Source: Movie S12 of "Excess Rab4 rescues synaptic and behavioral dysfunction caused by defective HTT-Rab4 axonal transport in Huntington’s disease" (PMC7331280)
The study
The authors ask which vesicles the huntingtin protein travels with inside axons, and examine the transport of vesicles carrying the small GTPase Rab4 in Drosophila larvae and in human neurons made from induced pluripotent stem cells (iNeurons).

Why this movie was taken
It shows a living iNeuron derived from a Huntington's disease patient (huntingtin with 72 glutamine repeats, Q72). A companion movie shows an iNeuron from an unaffected person. Neurons differentiated for 21 days were transfected with mCherry-Rab4a, which marks Rab4-containing vesicles, and imaged live at 100x two to four days later. There is one panel and one fluorescence channel, shown in greyscale: bright signal is mCherry-Rab4. The frames are about 0.5 s apart; the printed clock runs from 0 to about 73.5 s. Scale bar 5 µm. No structures are labelled in the frames, and the direction towards the cell body is not marked.

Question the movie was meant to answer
How do Rab4-carrying puncta behave over time in this patient-derived neuron: do they move, in which directions, and how far?

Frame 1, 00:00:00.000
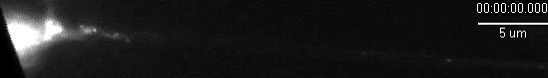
This patient-derived iNeuron sends a thin neurite away from an intensely fluorescent mass that is probably its cell body, though the direction to the soma is unmarked and a neighbouring transfected cell could also supply the glow. mCherry-Rab4a marks membranes carrying Rab4, a small GTPase that, in its GTP-bound form, sits on early endosomes and promotes fast return of internalised receptors to the surface. In axons generally, kinesins carry such vesicles along microtubules toward the terminal and dynein carries them back; many cargoes bind both motors, so they can pause or reverse. Huntingtin is known from other work to scaffold motors and adaptors on vesicles, so the experiment asks how Rab4 vesicles travel when huntingtin carries 72 glutamines.

At time zero, Rab4 is distributed very unevenly. The mass is saturated, so cytosolic and membrane-bound Rab4 cannot be separated there. Several Rab4 puncta crowd the first few micrometres of the neurite beside it, then a long stretch shows almost no resolvable vesicles, and four well-separated puncta, two of them very dim, lie roughly 20–35 µm from the mass. Faint diffuse Rab4 between them outlines two thin strands that meet near the brightest distal vesicle, so this may be a branch or two neurites lying together. The crowding could reflect vesicles entering, returning or stalled, or simply a thicker neurite. One frame cannot reveal motion, nor show that this pattern results from the mutation.

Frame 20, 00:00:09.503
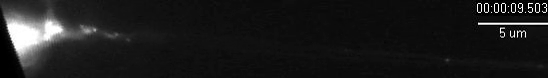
Two dim Rab4 vesicles in the sparse distal stretch travel along the same strand toward the bright mass, while the two brighter distal ones are held nearly in place. The leading dim vesicle covers about 1.2 µm in 9.5 s: roughly 0.15 µm/s for the first 6 s, then it almost stops without fading. The trailing one, much fainter and some 4 µm behind, covers about 1.6 µm and does not pause when the leader does, so the strand is not simply being pulled in as a whole.

If the mass is the cell body, this is retrograde travel, most likely by dynein. It is slow: in fly larval axons, retrograde Rab4 runs fall into a class below 1 µm/s and a fast one at about 1–2.25 µm/s (PMC13070254). Opposing kinesin, tethers or unresolved brief pauses could slow these vesicles, and movement with a sliding microtubule remains possible.

The two brighter distal vesicles shift by only about 0.1 µm. In the proximal group, one vesicle starts to slide toward the mass after about 5 s while those on either side stay put, so this group is not wholly anchored. These few movers cannot show an effect of Q72.

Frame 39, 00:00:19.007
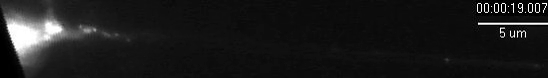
Both dim Rab4 vesicles keep travelling toward the bright mass, so the leader had paused rather than stopped for good. The leader barely moves until about 12.5 s, then covers roughly 0.7–0.8 µm by 19 s, speeding up after 16 s. The trailing vesicle keeps going through that pause and covers about 1.6–1.7 µm in this interval, closing the gap to some 3 µm. Resuming in the same direction suggests that the leader's motor, probably dynein if the mass is the soma, stayed engaged or re-engaged. A brief tether, an obstacle or opposing kinesin could each explain the halt.

The outermost vesicle also inches about 0.25 µm the same way, while the brighter one just inside it only jitters. That difference argues against drift of the whole neurite and suggests that each vesicle is held or released locally. Within the proximal group, one vesicle continues its slide, ending about 0.7 µm nearer the mass than where it set out, but remains within the group as its neighbours hold. Whether Q72 contributes remains untested in this one cell.

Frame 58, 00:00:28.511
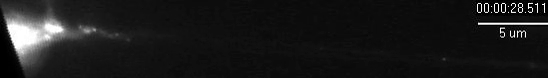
Rab4 vesicles advance toward the bright mass at very different paces along the same neurite. The leading dim vesicle covers about 1.1 µm, most of it between 19 and 24 s, and then slows to below 0.1 µm/s. The trailing dim vesicle moves about 1.2 µm and grows fainter. The outermost vesicle continues a creep of about 0.05 µm/s that began near 10 s, gaining roughly 0.25 µm before it halts at about 26 s. The brighter vesicle between them stays put until about 26 s, then shifts 0.1–0.2 µm the same way.

These unequal paces, with the brightest proximal vesicles nearly fixed, argue against whole-neurite drift or simple retraction. Dynein repeatedly slowed by tethers or opposing kinesin would fit if the mass is the soma; local sliding of separate microtubules could also carry vesicles at this speed. The dim pair travels micrometres while the brighter pair barely moves, so some vesicles are engaged with a motor or moving track and others are probably held. The proximal slider stops about 0.9 µm from its starting place, still inside the group, and I see no vesicle moving clearly away from the mass.

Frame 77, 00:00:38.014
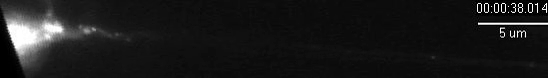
The brighter distal Rab4 vesicle, until now mostly held beside the place where the two strands meet, is released along the strand that the dim vesicles use. It edges forward until about 31 s, reaches roughly 0.13 µm/s between 31.5 and 35 s, then slows, covering about 0.8 µm toward the bright mass. The hold beside a meeting point may mean an obstacle or tether there, but one case cannot show that. The two dim vesicles continue the same way more slowly, by about 0.6 and 0.7 µm, the trailing one being very faint. The outermost vesicle hardly shifts, so the neurite is not drifting as a whole.

A Rab4 punctum also moves away from the mass. From about 30 s it separates from the saturated edge and enters a short side process, advancing roughly 0.4–0.5 µm by 38 s. Its start is hidden in glare, but its shift along the process can be followed. Outward travel therefore occurs in this cell, perhaps by kinesin if the mass is the soma, although membrane flow or an actin motor could serve over so short a distance. The main proximal vesicles keep their places. None of this isolates an effect of Q72.

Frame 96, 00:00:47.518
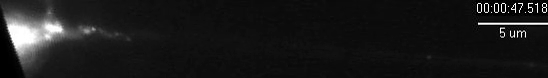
The brighter distal Rab4 vesicle finishes its run and is caught again, while the dim vesicles ahead of it travel on. The brighter one moves about 0.2 µm farther toward the bright mass by about 40 s, then stays within about 0.1 µm, so its whole excursion since 30 s is only about 1 µm. It does not spring back, so recoil of an elastic tether or a stretched neurite is less likely than movement along a track followed by re-anchoring. The motor, probably dynein if the mass is the soma, may have detached, been balanced by kinesin, or met an obstacle; a microtubule that slid and then stopped would look the same.

The leading dim vesicle speeds up and covers about 1.3 µm, and the trailing one, barely above background, about 1.5 µm. One vesicle stopping as others on the same strand accelerate again points to local control. In the side process, the Rab4 punctum advances only about another 0.1 µm outward and then holds. The outermost vesicle and the main proximal ones stay put. Transport here thus combines long holds with slow, sustained travel, and this cell alone cannot link that pattern to Q72.

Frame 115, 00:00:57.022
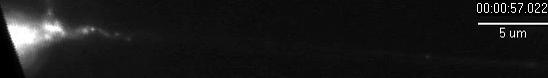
Rab4 traffic is split between travelling and held vesicles. The leading dim vesicle covers about 1.9 µm toward the bright mass in 9.5 s, its fastest interval so far at roughly 0.2 µm/s, although it is growing faint. Pauses earlier in its course did not stop it from travelling on, which suggests that it stayed coupled to a motor, probably dynein if the mass is the soma, or to a sliding track. The trailing dim vesicle can no longer be followed with confidence. The brighter distal vesicle, re-anchored after its roughly 1 µm excursion, ends within 0.1 µm of where it began, and the outermost one holds its position while dimming, from defocus or bleaching.

The proximal group rearranges after about 50 s. Its innermost membrane extends roughly half a micrometre toward the mass, while the small vesicle that had lain beside it is no longer separate; that vesicle may have moved into line, or membrane may have stretched or divided. A vesicle farther out steps about 0.2 µm the same way, but its outer neighbours stay fixed. In the side process, the Rab4 punctum holds. Why some vesicles stay held, and whether Q72 matters, remains open.

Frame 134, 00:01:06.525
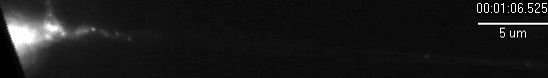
The outermost Rab4 vesicle, held since about 26–30 s, begins to move again toward the bright mass. It stays nearly in place until about 63.5 s, then shifts roughly 0.2–0.3 µm, most of it after 65 s. Holding for more than 30 s therefore did not mean permanent loss of motility. The brighter vesicle nearer the mass shifts by less than 0.1 µm, so the release is local. Dynein pulling against a tether or opposing kinesin would fit if the mass is the soma; a locally sliding microtubule remains possible.

The leading dim vesicle travels another 1.3–1.4 µm by 63 s, still at about 0.2 µm/s, and then sinks into background. It has come about 8 µm from its first position, so slow travel can be sustained for a minute in this neurite. In the proximal group, the membrane that extended toward the mass shifts little more, and the outer vesicles hold.

In the side process, the first Rab4 punctum slips about 0.1 µm back toward the mass, and a second one enters the field farther out after 63 s, moving inward by about 0.2 µm. Traffic there thus runs both ways over short distances. These few vesicles cannot show an effect of Q72.

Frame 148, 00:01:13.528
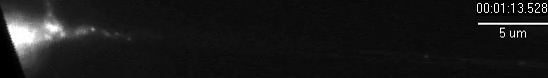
The outermost Rab4 vesicle keeps creeping toward the bright mass, at no more than about 0.1 µm/s. It covers about 0.25–0.3 µm by 70 s, then edges roughly 0.1 µm farther and ends dim and blurred. With its earlier step, this makes about 0.6 µm since 63 s. Short advances without slipping back fit dynein pulling intermittently against a tether or opposing kinesin, if the mass is the soma; local microtubule sliding remains possible. The second Rab4 punctum in the side process also edges inward by 0.1–0.2 µm.

The brighter vesicle has held its new site for over 30 s, and the proximal Rab4 vesicles keep their new arrangement. Across the movie, the brighter vesicles are mostly held, with excursions of about 1–2 µm or less, whereas two dim ones travelled some 7–8 µm toward the mass at 0.1–0.2 µm/s. Along the neurite all clear movement is toward the mass; the only clear outward movement was the half-micrometre advance in the side process. Too few vesicles are visible here to establish a directional bias or attribute it to Q72.

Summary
Rab4 is a small GTPase on early endosomes that promotes rapid return of receptors to the cell surface. In axons generally, kinesin carries such vesicles outward and dynein carries them back, with huntingtin helping to link vesicles to motors. In this Q72 iNeuron, Rab4 vesicles crowd the neurite beside a saturated mass, probably the cell body, and four are resolved farther out, where faint Rab4 outlines two strands that meet. Two dim vesicles travelled slowly along one strand toward the mass for most of the movie: the leader about 8 µm by 63 s, the trailing one about 7 µm by 48 s, when each neared background. The brighter distal vesicle was mostly held beside the meeting point until about 30 s, moved roughly 1 µm by 40 s, then held at its new site. The outermost crept from 10 to 26 s, held, and moved about 0.6 µm after 63 s. One proximal vesicle slid about 0.9 µm toward the mass by 25 s, and the innermost part of the group extended the same way after 50 s. Dynein slowed by tethers or kinesin would explain this if the mass is the soma; sliding microtubules are an alternative.

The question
Rab4 puncta fall into held and travelling ones. The brighter ones stay nearly in place for long periods, the two distal ones moving net about 1.6 and 1.3 µm. Two dim ones move about 7–8 µm, at 0.1–0.2 µm/s with pauses. Along the neurite all clear movement is toward the mass; one punctum moves about 0.5 µm outward in a short side process. The frames at 0, 19, 38 and 57 s show the travel best, but the dim vesicles need contrast or a kymograph. Calling the direction retrograde depends on the unmarked soma. In the companion movie of the unaffected cell, most bright puncta also hold, and a few move about 1–1.5 µm, in both directions, at similar speeds. This pair therefore does not by itself show slower movement in Q72; that needs many cells.

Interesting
First, distal vesicles on the same strand pause and advance at different times, without slipping back. One dim vesicle kept moving while the other paused, and the brighter one stopped as both travelled on. This suggests local control, and makes retraction of the whole neurite unlikely. I am fairly sure of the timing but unsure of the cause. Imaging Rab4 with labelled microtubules, before and after dynein inhibition, would separate motor pulling from microtubule sliding.

Second, the dimmest vesicles travel farthest, while the brighter ones hold. Dim spots may be smaller carriers and bright ones larger, tethered endosomes, but with four vesicles this is a guess. Tracking many vesicles, with endogenously tagged Rab4, would test whether brightness predicts motility and whether overexpression matters.

Third, a thin process projecting sideways from the mass is already present at the start, and Rab4 puncta move in it. One leaves the saturated edge from about 30 s, advances outward, then holds; another enters from farther out after 63 s and moves inward. The movements are clear but short, and falling glare helps reveal the first. A membrane marker and a wider field would show whether this is a second neurite.

